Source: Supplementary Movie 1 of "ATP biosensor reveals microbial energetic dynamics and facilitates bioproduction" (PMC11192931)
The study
The authors use a genetically encoded fluorescent ATP sensor to follow ATP levels in cultures of Escherichia coli and Pseudomonas putida through different growth phases and on different carbon sources, and relate them to the making of useful products.

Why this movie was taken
It is a control for the ATP measurements, because a change in cell volume could by itself alter the concentration of ATP inside a cell. Wild-type E. coli MG1655 cells grow on a 1.5% low-melt agarose pad made with M9 minimal medium and 0.1% glucose, in a humid chamber at 37 °C. The pad was seeded with exponentially growing culture. Single panel, phase contrast, 100x oil objective; there is no fluorescent marker, and cells look dark on a grey background. The methods give one image every 5 min for 14 h; the file has 181 frames, which does not exactly match that, so the total time is unsure. No clock or scale bar is visible in the first and last frames. The authors measured cell areas over time across multiple cell lineages.

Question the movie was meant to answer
How does the size of individual cells behave over the course of growth on the pad, and does it change, and by how much?

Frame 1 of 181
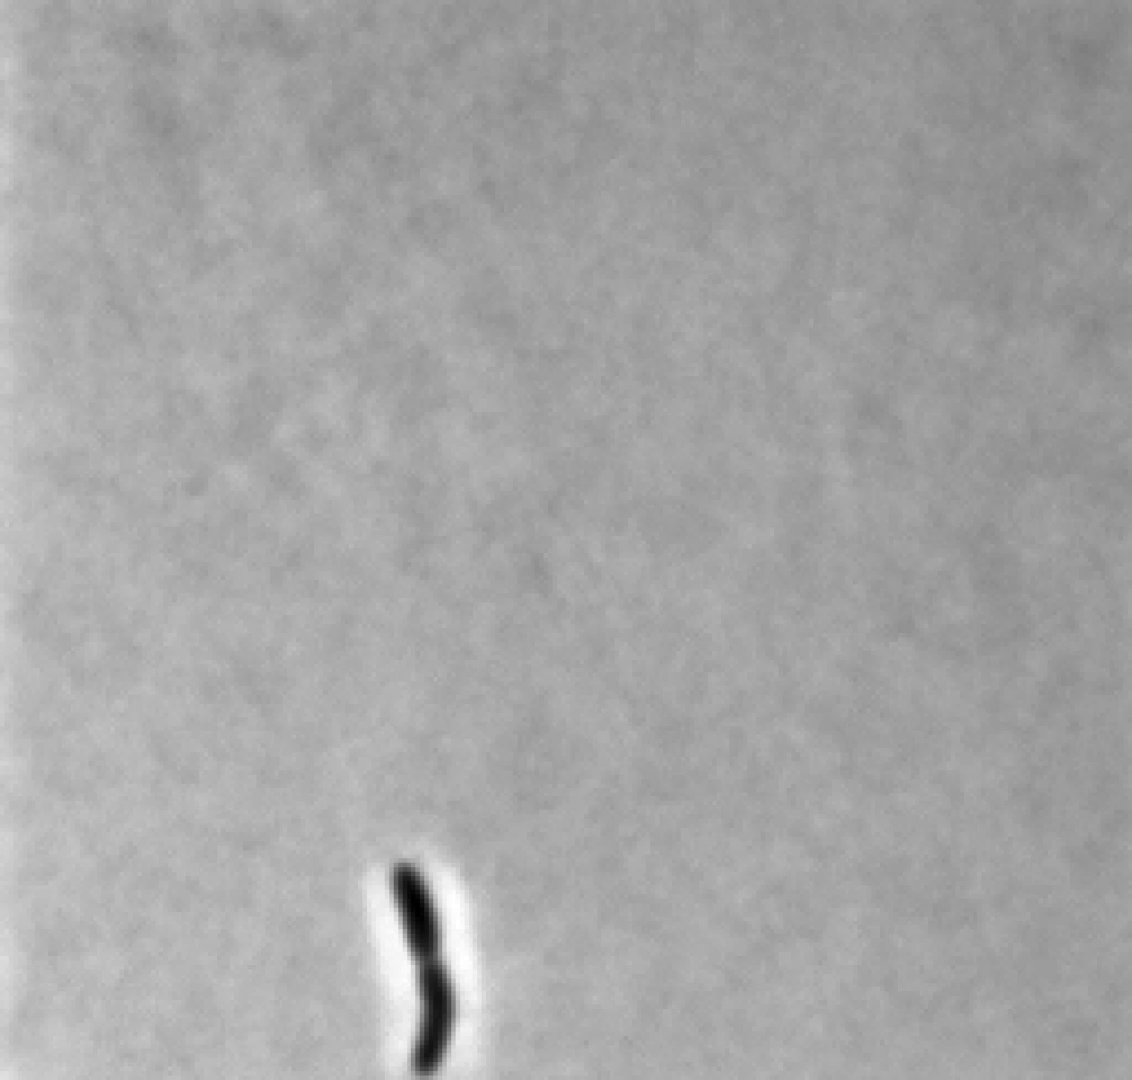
The system is a founder lineage of wild-type *E. coli* about to build a microcolony on glucose minimal agar. Each cell is a rod of dense, protein- and RNA-rich cytoplasm, which makes it dark in phase contrast, inside a peptidoglycan wall that holds against turgor. In growing *E. coli*, MreB-guided synthesis inserts new wall along the sides, so the rod lengthens at nearly constant width. An FtsZ ring then directs septum building at midcell. From other work, cells add a roughly fixed volume per cycle, which keeps size steady, and that volume falls when nutrients allow only slower growth. ATP concentration depends on synthesis, consumption and the volume holding it, so the experiment asks whether volume, judged here by cell area, stays steady enough not to distort the sensor readings.

Now the lineage is at the end of a division: two rods of similar length and width lie pole to pole, joined at a narrow, paler waist where the septum has formed or is closing. Phase contrast cannot show whether their cytoplasms have already separated. The deep constriction fits the exponentially growing inoculum, although growth on this pad is not yet shown. The slight bend at the junction probably means the new poles are beginning to hinge apart.

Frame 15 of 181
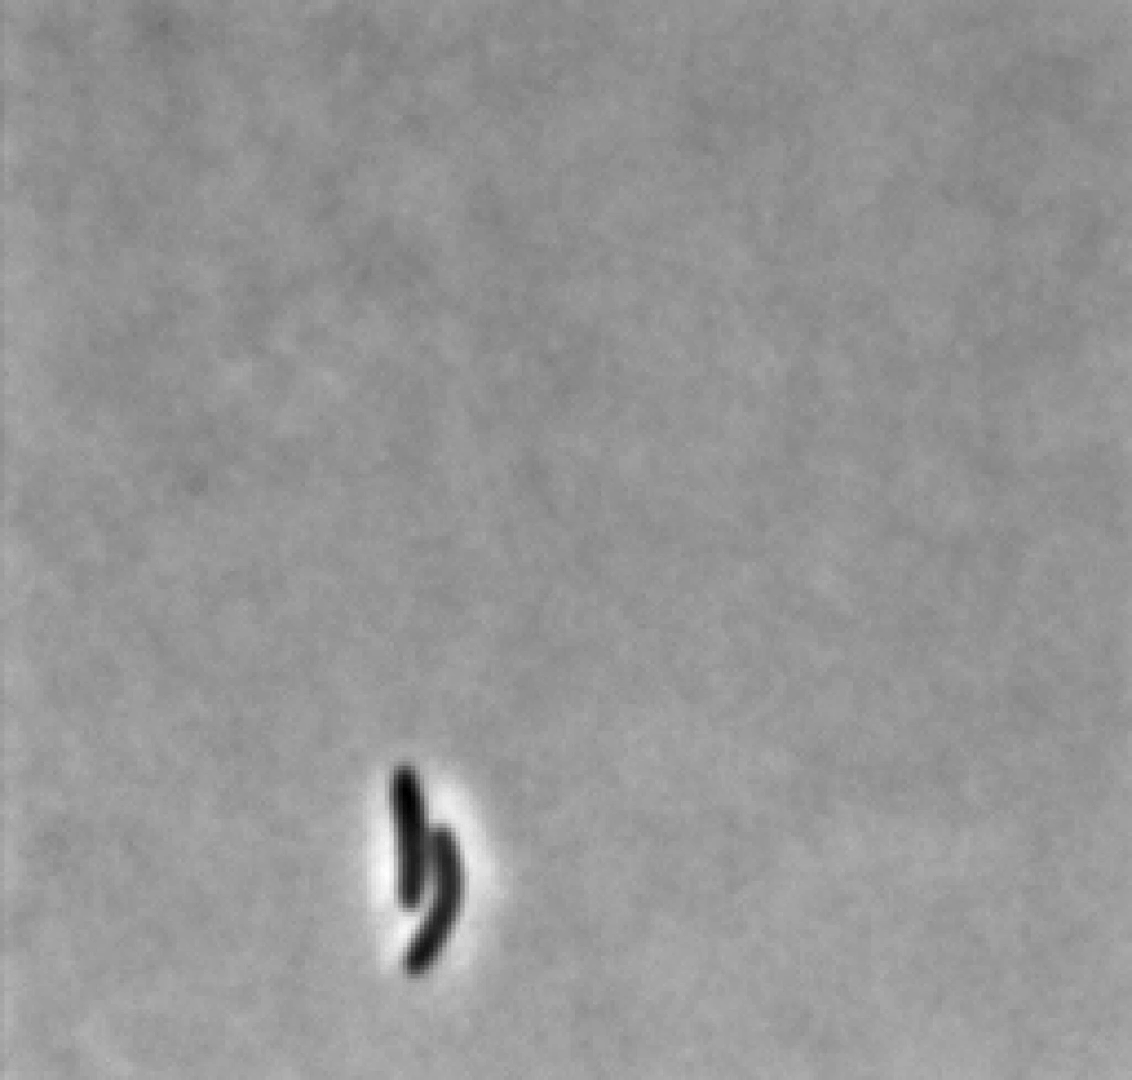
The two sisters have completed separation and are now elongating without dividing again. Their new poles are already offset by frame 3, which implies that septal peptidoglycan has been split, probably by the amidases that do this in *E. coli*. Each rod is now about 35–40% longer at roughly constant width, as expected from side-wall insertion. This confirms that the lineage grows on the pad.

Lengthening looks slow at first and faster after about frame 10, perhaps as the cells adjust to the pad. If frames are 5 min apart, the overall rate is below what is usual for glucose minimal medium at 37 °C.

The pair's end-to-end span barely changes because the new poles slide past each other. Adhesion between the sisters and drag from the agar probably favour this, and may keep one sister bent. The size increase so far is ordinary growth within one cycle, so it does not yet show a change in average cell size. The slight late paling is probably focus.

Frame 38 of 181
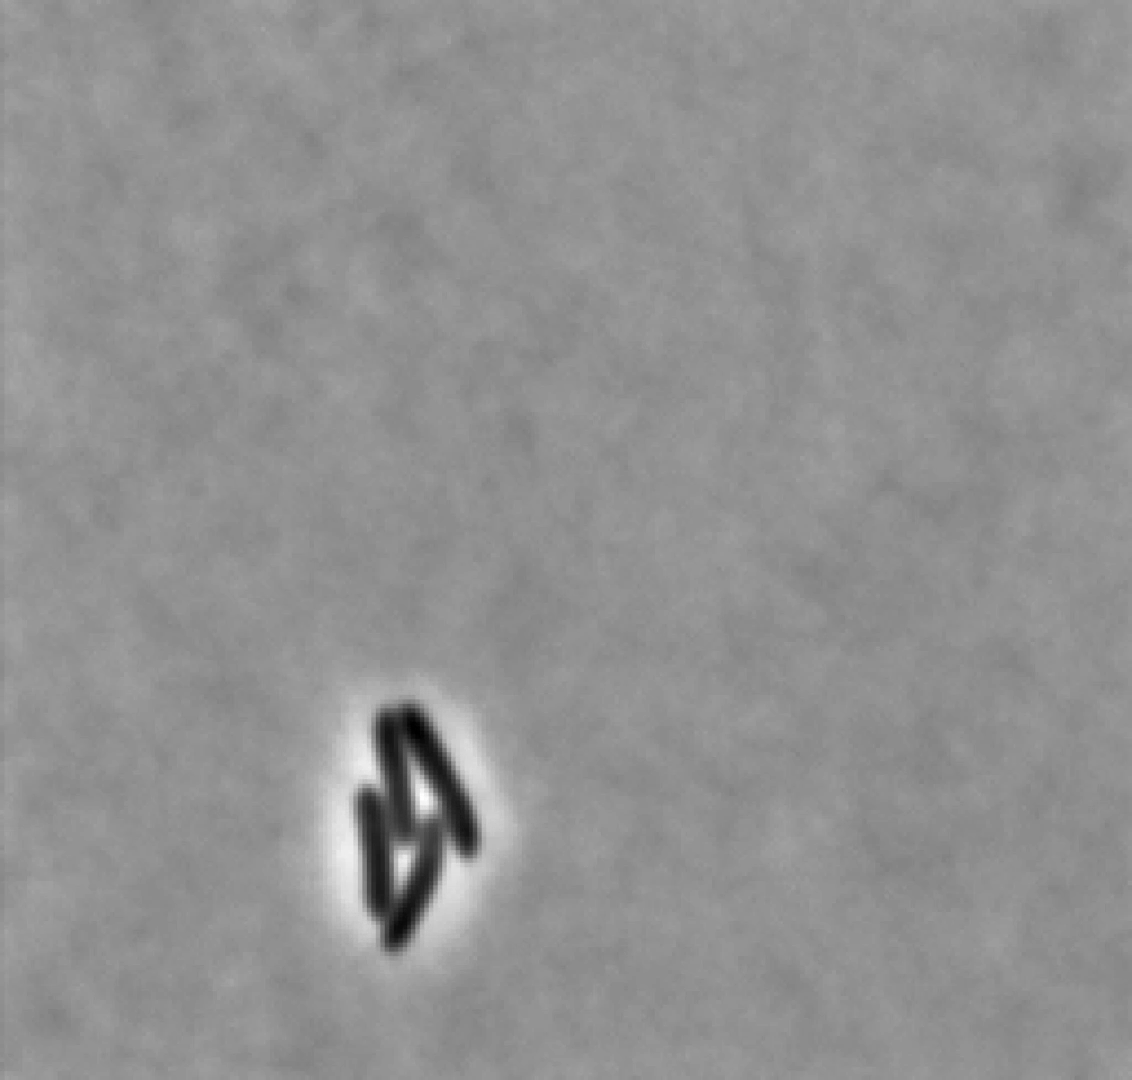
The two sisters have each completed a full cycle and divided almost in step, making a four-cell microcolony. Both rods show a midcell constriction by frame 27, and the daughters have hinged apart by about frame 30. This synchrony fits their shared birth time and similar growth rates.

The newborns are close to the founders' starting length at similar width, so division has roughly reset cell size, as the adder model predicts. Since then they have lengthened by a few tenths. One upper daughter is now clearly longest, but one generation is too few to reveal a trend.

The bent sister gave straight daughters, with the old bend near the division site, so its curvature was probably elastic bending rather than permanently curved wall. After division, one lower daughter slid alongside its upper sister. Growth against neighbours and adhesion at the outer poles probably drive this side-by-side packing and leave small gaps between cells.

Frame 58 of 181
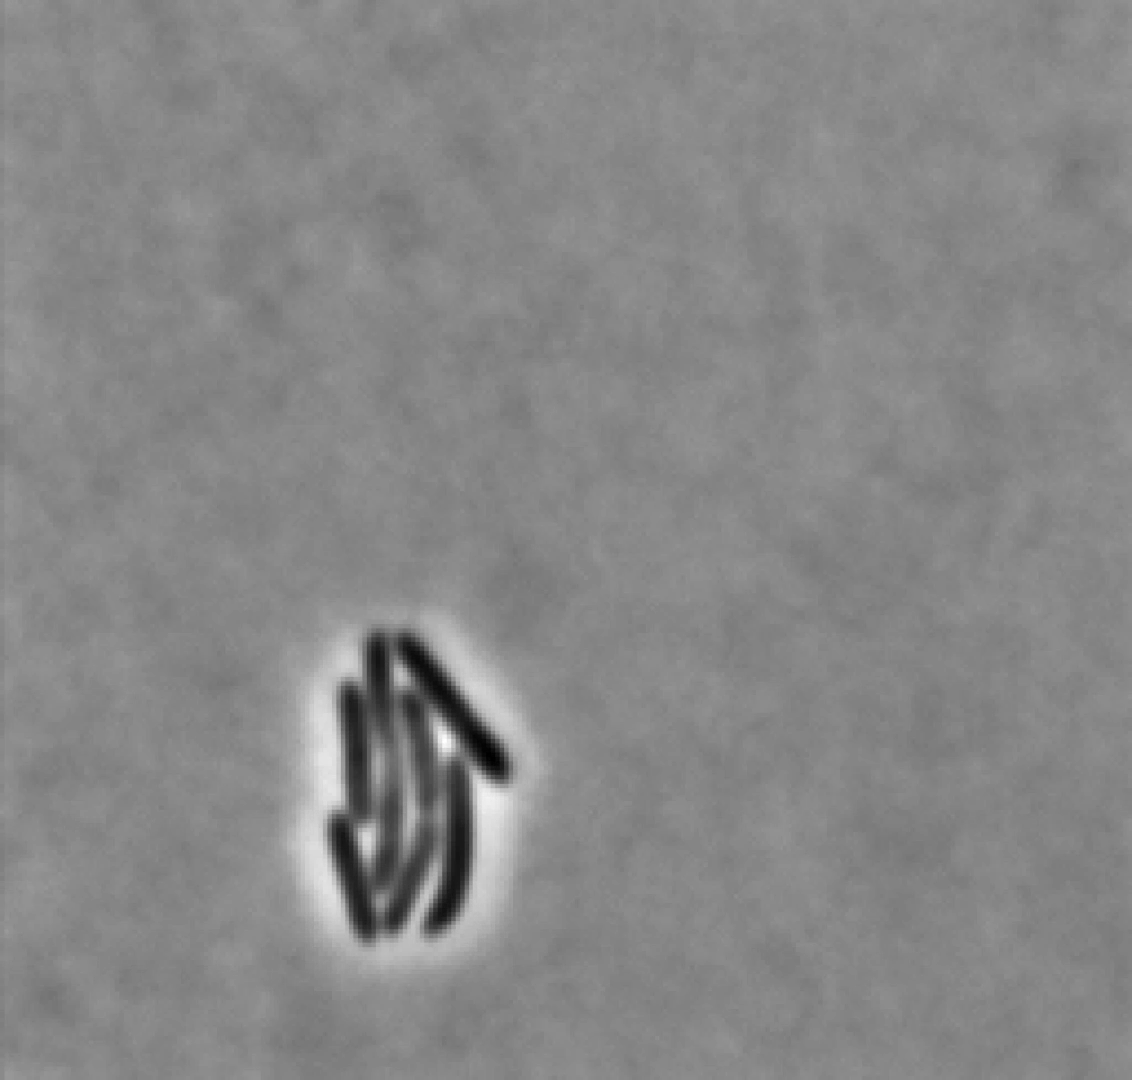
The lineage is completing another round of division, but less synchronously, moving from four cells to at least six. The longest upper daughter divides first, with a deep constriction by frame 48 and hinged-apart daughters by 51. The outer lower daughter, shorter at frame 38, constricts at about 51 and separates by 55. Longer cells reaching division earlier fits size-linked timing, such as the adder, in which small birth differences spread division times.

Both cells divide at about twice newborn length, and their daughters start near the previous newborn size, so individual size still oscillates about twofold without clear drift. This cycle takes roughly 18–25 frames, shorter than the first, supporting an initial adjustment to the pad.

The two inner cells are at least as long as their siblings were at division; one has a pale bend that may be a septum. Their paler, thinner look is probably overlapping phase halos, not lost mass. Growth between neighbours probably bows them, while the first-divided pair pivots at its new poles, one daughter splaying outward.

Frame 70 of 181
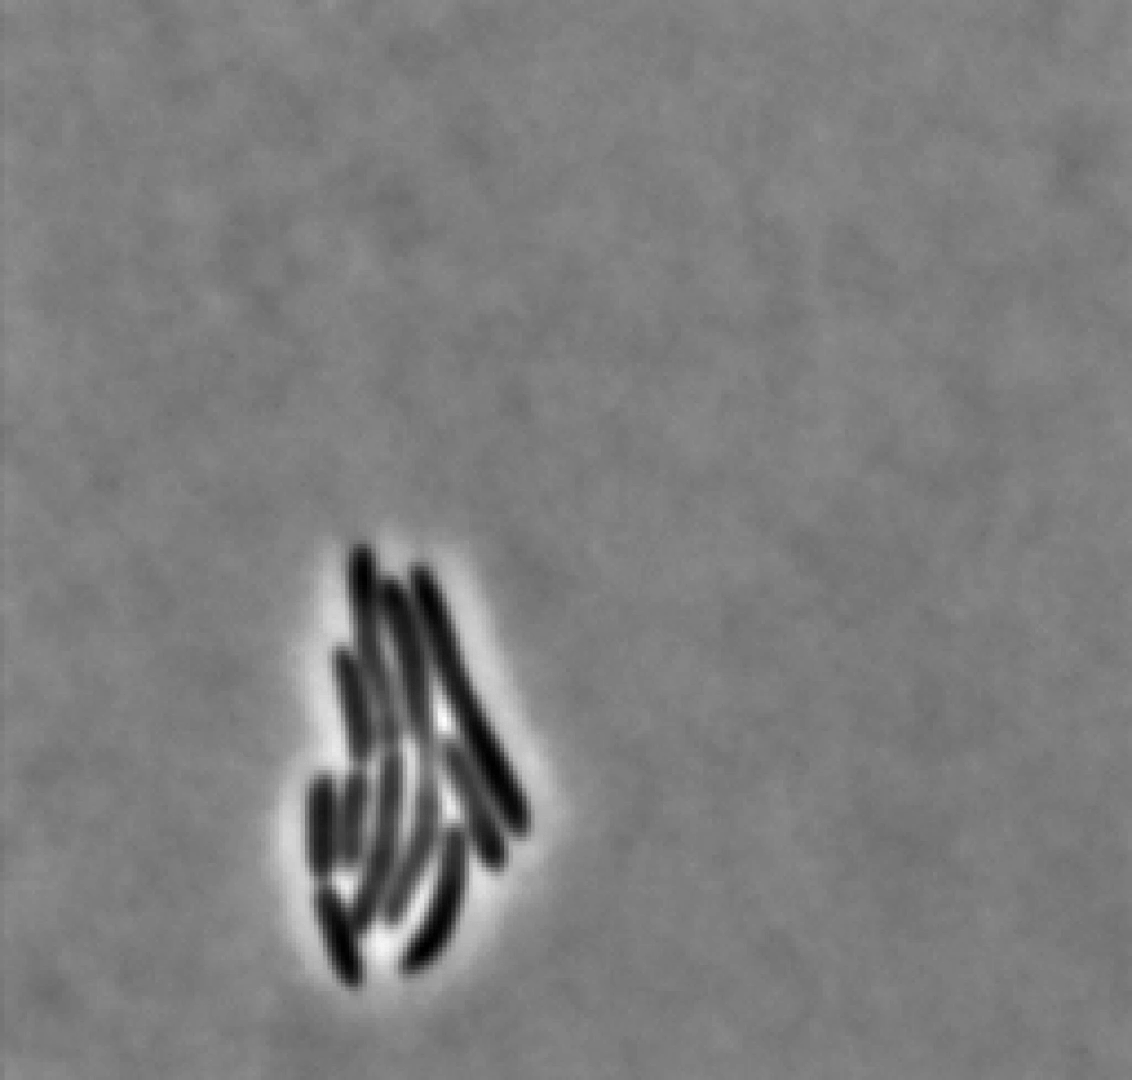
The lineage is growing faster and dividing less in step, going from at least six cells to about eleven. The curved member of the first-divided pair constricts at frame 62, and its daughters hinge apart by 64. The two short outer cells on the opposite flank constrict around 68 and are each two by 70. These cycles last roughly 12–16 frames, shorter than before, so adjustment to the pad was probably still under way.

Pale junctions now split both inner rods into pairs already longer than newborns. These septa probably closed near frame 58, hidden by overlapping halos, so that colony was probably nearer eight cells.

Size at division varies. The splayed cell lengthens by about two-thirds without visibly separating, past the length at which its sister divided, whereas the short outer cells divide early, giving the shortest newborns so far. This looks like cell-to-cell scatter, though it could be the start of a decline in size. Growth along the rods stretches the colony, and the splayed cell swings back toward its axis, probably through adhesion and neighbour contact.

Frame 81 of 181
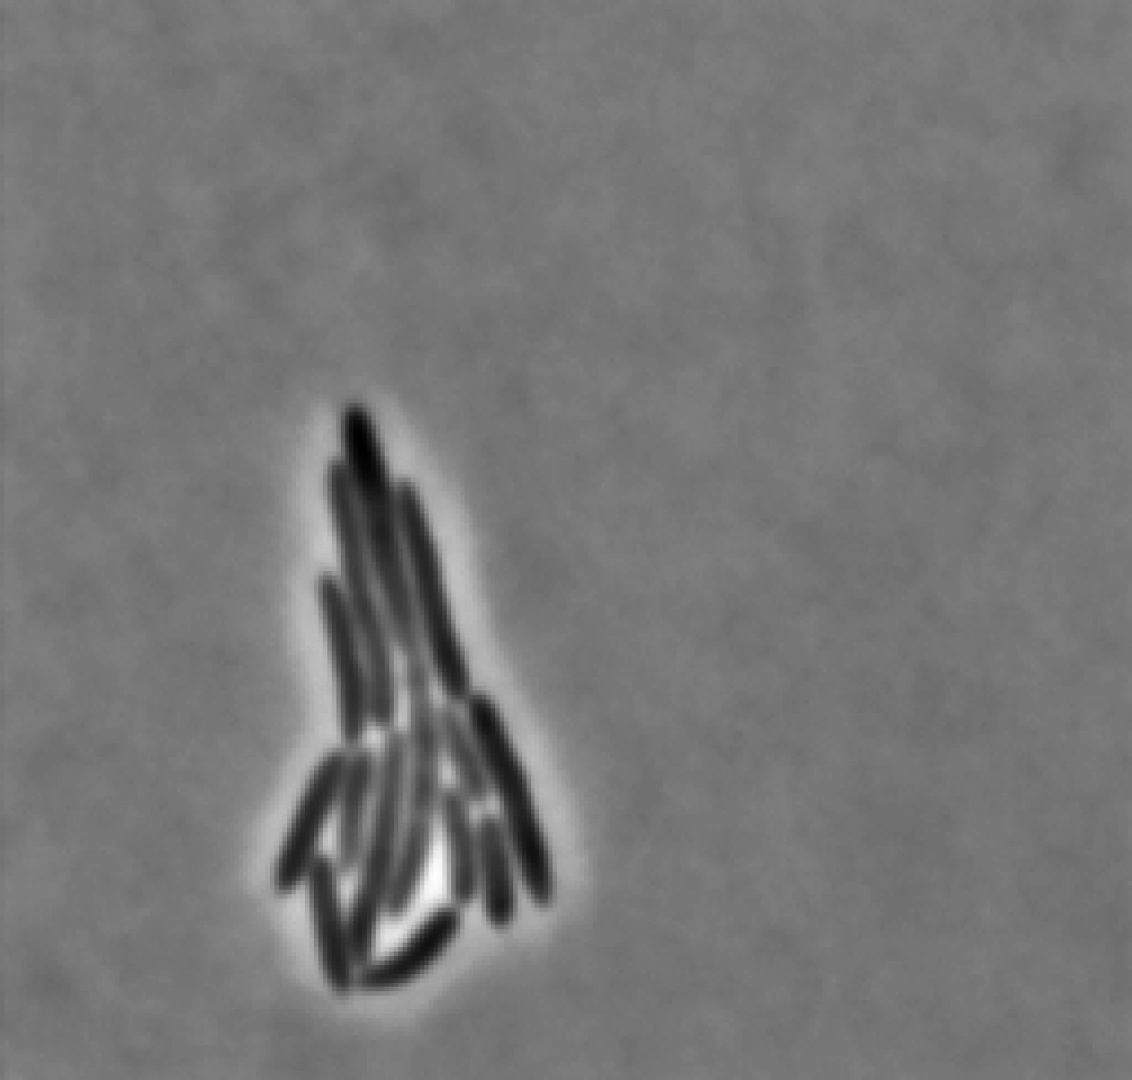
The lineage is still in active growth, rising from about eleven cells to at least fourteen as three divisions finish. The long splayed cell divides around frame 74, after about 23 frames. Its curved sister's two daughters cycle faster: the lower one has split by 79, the other by 81, roughly 15–17 frames after birth. The long cell's daughters start about one and a half times as long as these newest newborns and lengthen by about a third by frame 81.

This supports scatter in division size rather than a colony-wide decline. Two outer flank cells that were born short have lengthened by about a third to a half without dividing, consistent with size-linked timing, which should pull extremes back toward the mean.

One central rod pushes its outer pole past its neighbours, while the opposite end of the colony barely moves. It is probably extruded by growth and sliding within the packed bundle, perhaps with a septum hidden by halos, which also make inner-cell widths and counts unreliable.

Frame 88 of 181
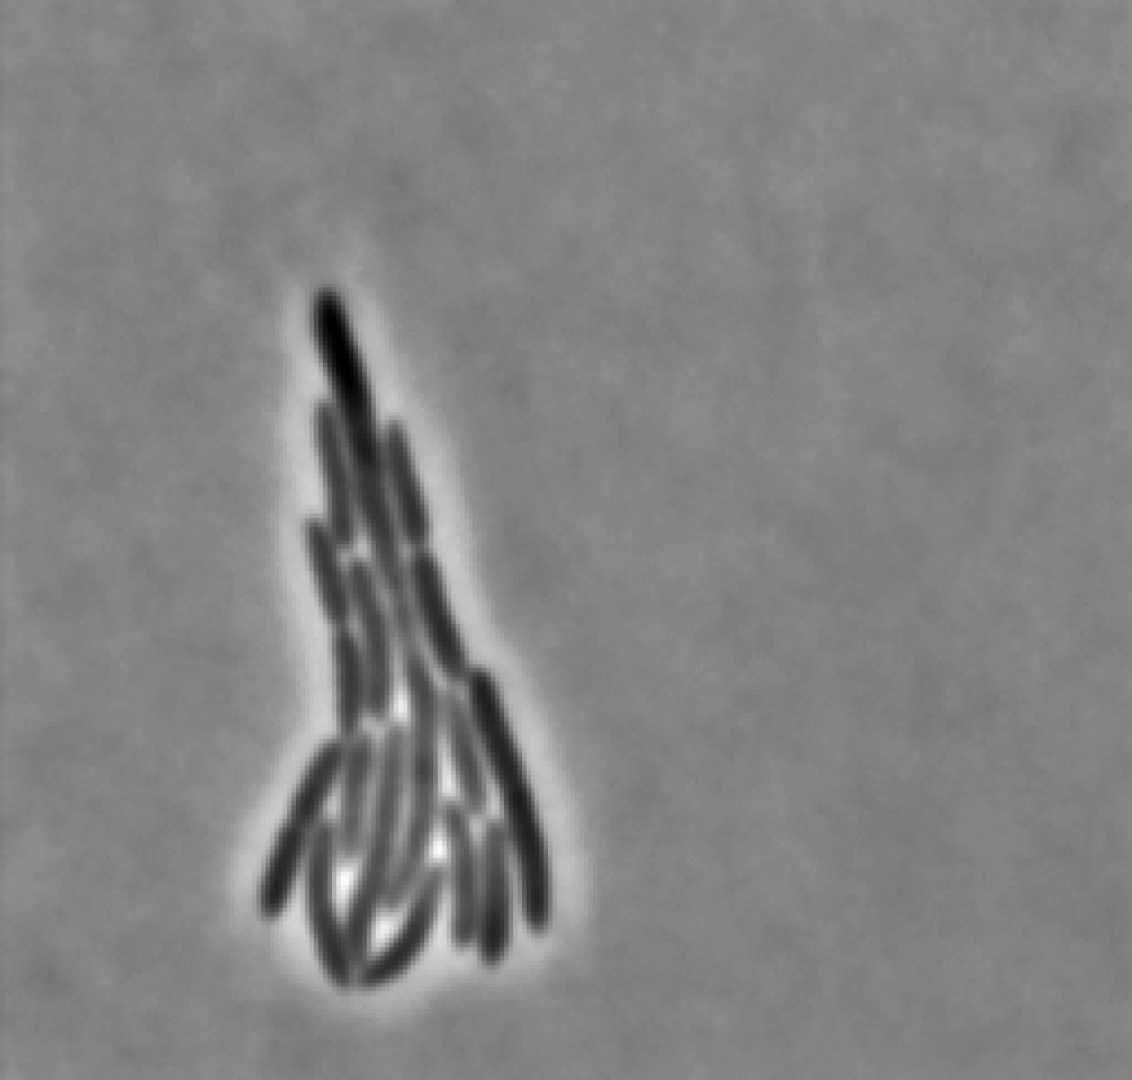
The colony keeps growing and dividing, going from at least fourteen cells to about seventeen, but growth is no longer uniform. Two upper rods on opposite sides of the bundle have split by frame 85, and a shorter outer rod shows a clear midcell junction by 87–88. Daughters from the longest divider start roughly 40% longer than those from the shortest. The long rod on the other flank has lengthened by about a quarter with no visible septum. In the same frames two rods deep in the base have lengthened by only about 1–2%, so some enclosed cells have nearly stopped while exposed ones still elongate at close to the earlier rate. Newborns are not uniformly shorter, so there is no clear decline in size yet.

The central rod's outer pole advances about twice as far as the neighbouring poles while the opposite end stays put. Growth along this chain probably drives it past its neighbours, with the far end held by adhesion or drag.

There, the curved newborn swings its free pole inward toward the bundle's axis, shrinking the gap. Contact and adhesion probably align it.

